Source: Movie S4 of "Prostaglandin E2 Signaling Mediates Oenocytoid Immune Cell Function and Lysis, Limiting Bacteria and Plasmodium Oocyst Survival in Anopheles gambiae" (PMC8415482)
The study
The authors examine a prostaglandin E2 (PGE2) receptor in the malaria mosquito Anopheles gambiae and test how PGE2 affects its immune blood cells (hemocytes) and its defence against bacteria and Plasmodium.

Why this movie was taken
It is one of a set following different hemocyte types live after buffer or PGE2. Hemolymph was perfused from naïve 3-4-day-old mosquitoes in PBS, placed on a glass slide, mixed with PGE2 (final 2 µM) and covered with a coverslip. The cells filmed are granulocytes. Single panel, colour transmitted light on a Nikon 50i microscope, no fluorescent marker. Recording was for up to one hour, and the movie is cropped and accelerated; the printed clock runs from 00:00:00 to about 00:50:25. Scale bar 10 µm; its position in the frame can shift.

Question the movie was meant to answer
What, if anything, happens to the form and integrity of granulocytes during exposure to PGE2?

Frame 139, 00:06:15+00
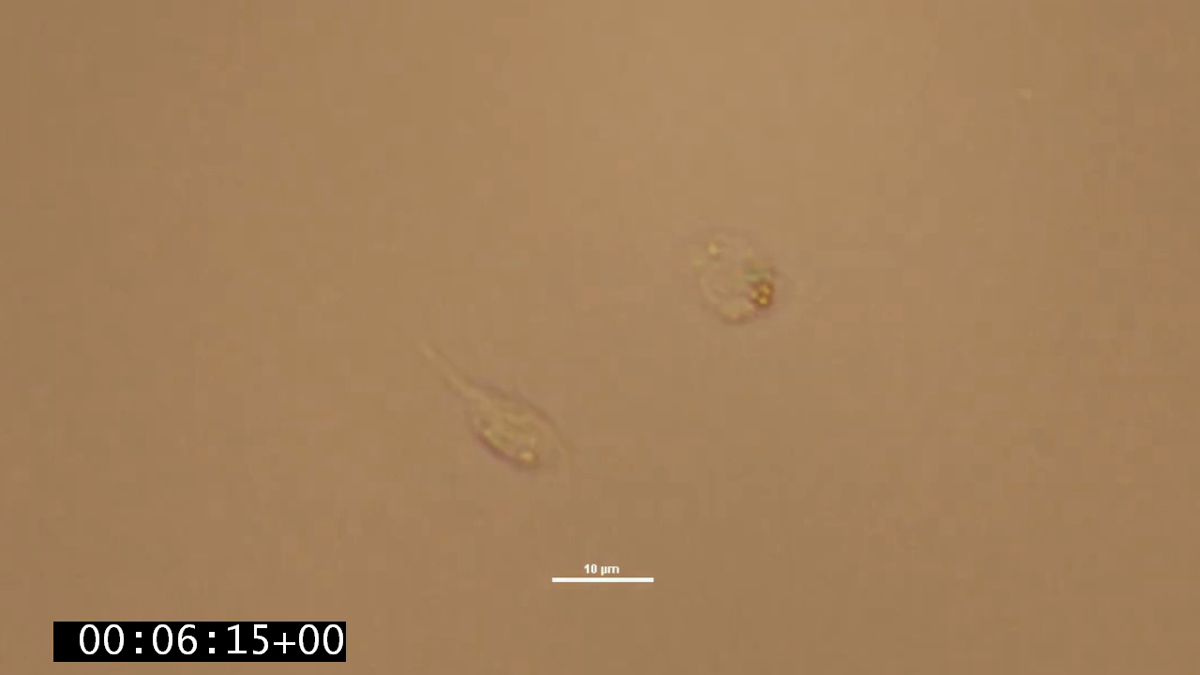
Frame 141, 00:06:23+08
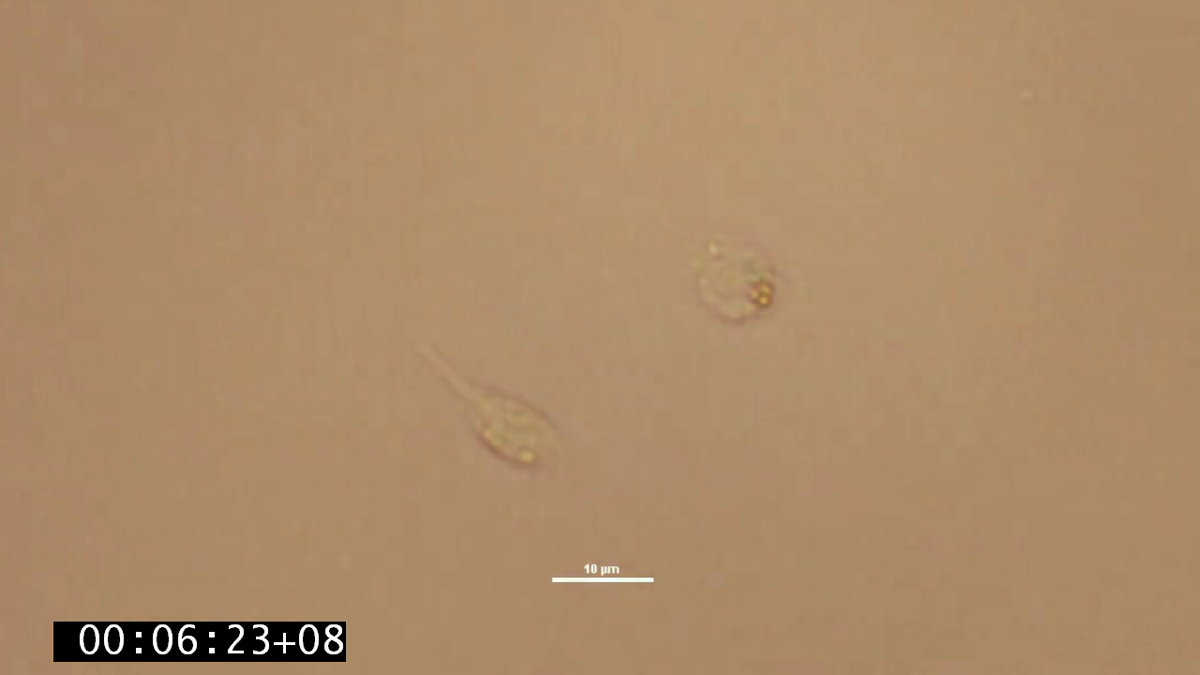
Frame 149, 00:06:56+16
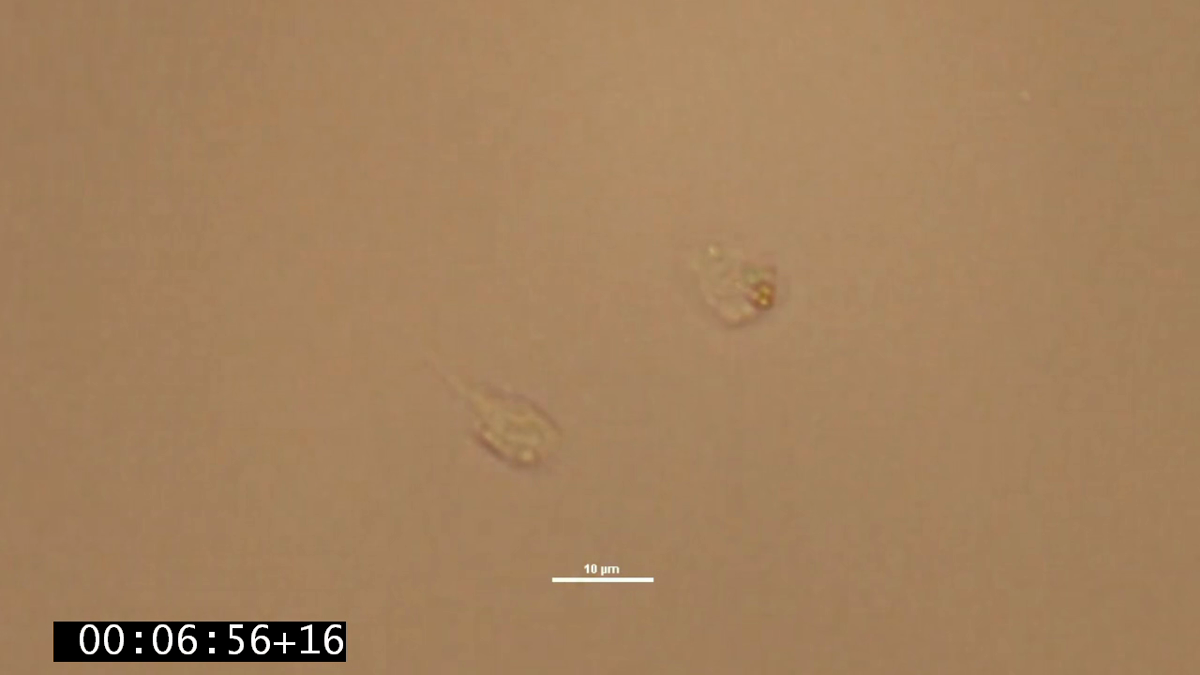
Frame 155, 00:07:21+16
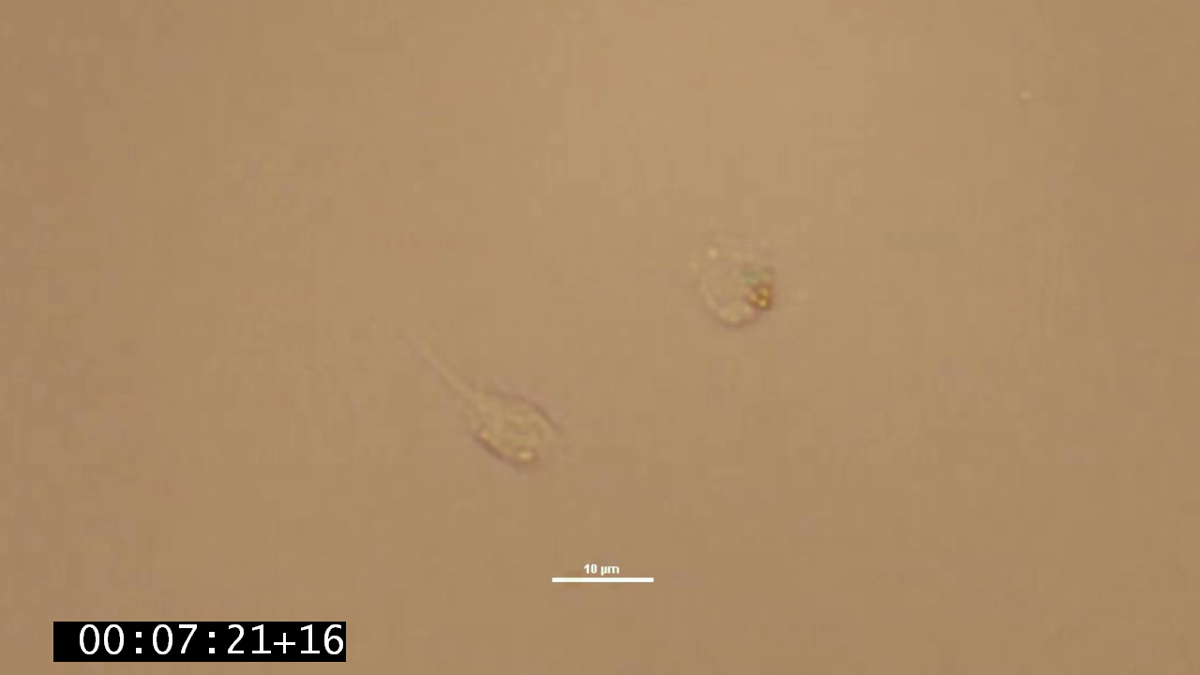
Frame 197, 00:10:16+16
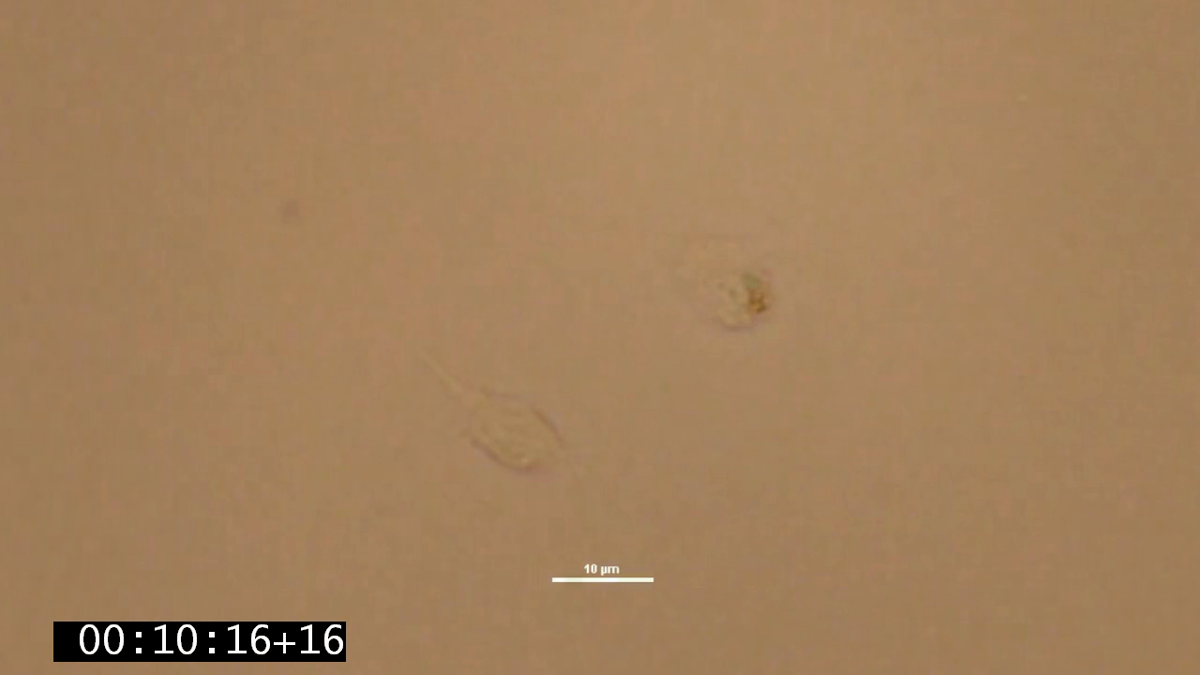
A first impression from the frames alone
Contents turn as a group in one direction for about 45 minutes, by unequal angles, without the cell migrating. Seen: measured from the pigmented cluster, three other landmarks all turn the same way (clockwise as displayed) and do not return. My contact-sheet estimates are about 45 degrees for the far-side granule, 60-80 degrees for the adjacent inclusion and 25 degrees for the lobe. The spindle cell and glass specks share a field drift of about 4 µm but show no such steady turn. Inference: unequal angles fit sheared cytoplasmic flow, perhaps a swirling actin cortex or a turning microtubule aster, better than rigid rolling of the cell. In other adherent cells, chiral actin swirling is known on isotropic substrates; I know of no description in mosquito hemocytes. A role for PGE2 is untested.

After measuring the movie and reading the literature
Blood cell's contents turn slowly and unevenly
In one attached mosquito blood cell, four inclusions all ended up turned in the same direction, by about 40 degrees over 45 minutes and at different times; this single cell cannot show that the drug, or any fixed handedness, is the cause.

One broad granulocyte, in 2 µM PGE2 by its title card, is the whole sample. What drives the motion, and whether PGE2 matters, could not be tested: there is no cytoskeletal label, inhibitor, z-stack or second treated cell of this kind.

The net turn is real. Against glass specks, which show no field rotation (0.00°), 4 of 4 landmarks end clockwise as displayed: a far-side granule, a pigment cluster, a turquoise inclusion and a pale lobe, moving 1.6 to 3.2 µm. A single turn of about 40° explains 95% of their relative motion. The spots within the pigment cluster turn 42-51° as well. A cruder whole-cell match gives less, 27-30°.

The first reader's unequal angles partly depend on the chosen origin. Measured about mid-cell they are 49, 32, 50 and 30°, so they are weak evidence for sheared flow. Timing is better evidence for internal slippage. The granule hardly moves for 22 minutes, makes 73% of its run in about nine minutes, then slows, while its steps correlate negatively with those of the other three (11 steps only). Yet the summed turn is clockwise in 9 of 11 steps, so the parts are not independent either. The pigment spots and lobe also turn back early on. I could not tell whether the cell margin turns, because the outline was too noisy.

In the PBS movie, 3 cells give a mixed picture: one does not turn, one turns 18-21° clockwise with no better fit than no turn, and in one a single granule runs about 71° counter-clockwise while its two neighbours wander and return. A circling inclusion thus occurs without PGE2, but a coherent group turn was not clearly repeated, and handedness is unsupported.

I favour loosely coupled internal rearrangement (60%) over a near-rigid turn of the endoplasm or cell (28%), a chiral swirl (8%) or tilt (4%). The source paper uses S3 and S4 only to report no granulocyte lysis. Figure 5, the only live-imaging figure by caption, shows oenocytoids; the supplement lists movie titles. The nearest known result that I opened is persistent clockwise rotation of nucleus and cytoplasm in Caco-2 cells. What is left as new is only the cell type, in one cell.

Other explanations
1. Nearly rigid turn of the endoplasm or cell body, about 28%. For: 95% rigid fit; cluster self-turn 42-51°; 9 of 11 clockwise steps. Against: granule 35° while others move 5-8° in one interval; negative step correlations. Needed test, whether the cell margin also turns, was tried and failed: outline segmentation too noisy.
2. Persistent chiral actin swirl or turning microtubule aster (first reader), about 8%. For: one net direction, and a summed turn that rarely reverses. Against: landmarks out of step; a counter-clockwise granule in 1 of 3 PBS cells. Needed test (labels, many cells) cannot be run here.
3. Tilt or focus change, about 4%. For: focus does vary, and there is no z-stack to exclude tilt. Against: the granule's sideways run of about 2.4 µm is followed through close frames without reversal on refocus.
4. Drift or field rotation: excluded, 0.00° in S4 and 0.01° in S3.
5. PGE2 effect: untested, 1 treated cell.

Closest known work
Nearest opened: PMC12387757 (passages). Isolated Caco-2 cells: nucleus and cytoplasm rotate clockwise from the dorsal side at about 50°/h, n=22, no counter-clockwise cell, attributed to a dorsal actomyosin ring. Same: contents of a spread, non-migrating cell turn, at a similar mean rate (about 54°/h here). Differs: one insect cell, unlabelled, landmarks out of step, view orientation unknown. It also cites nuclear rotation in other cell types.
PMC6432717 (opened, passages): chiral actin swirling on adhesive islands, counter-clockwise in fibroblasts, clockwise in latrunculin-treated keratinocytes.
PMC10942803 and PMC4398973: abstract openings only; organelle position in chiral myoblasts, and actin flow in fly hemocytes.
Left as new: only the cell type, a mosquito granulocyte. Four searches on hemocytes (27, 30, 31, 35) gave no such report in titles and abstract openings.

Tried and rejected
Mix-up with S3: rejected by title cards. Drift or field rotation: rejected. Granule identity swap: rejected by close frames. Cell outline orientation: failed, too noisy. Colour threshold for turquoise failed in many frames, replaced by local peak tracking. S3 rigid fit of -45° is driven by one granule (the other two end at -2° and 0°, after excursions of +37 to -14° and +8 to -11°), so it is not counted as a group turn. A long inclusion in the S3 lower cell goes from about 130° to 93-115°, counter-clockwise, mostly by frame 300, but later its shape is too round to trust. One script failed on frame numbering. My first draft said the motion as a whole was not steady: the summed turn is clockwise in 9 of 11 steps, so this now applies only to single landmarks. The first draft also left out the S3 left and lower cells; they are now given.

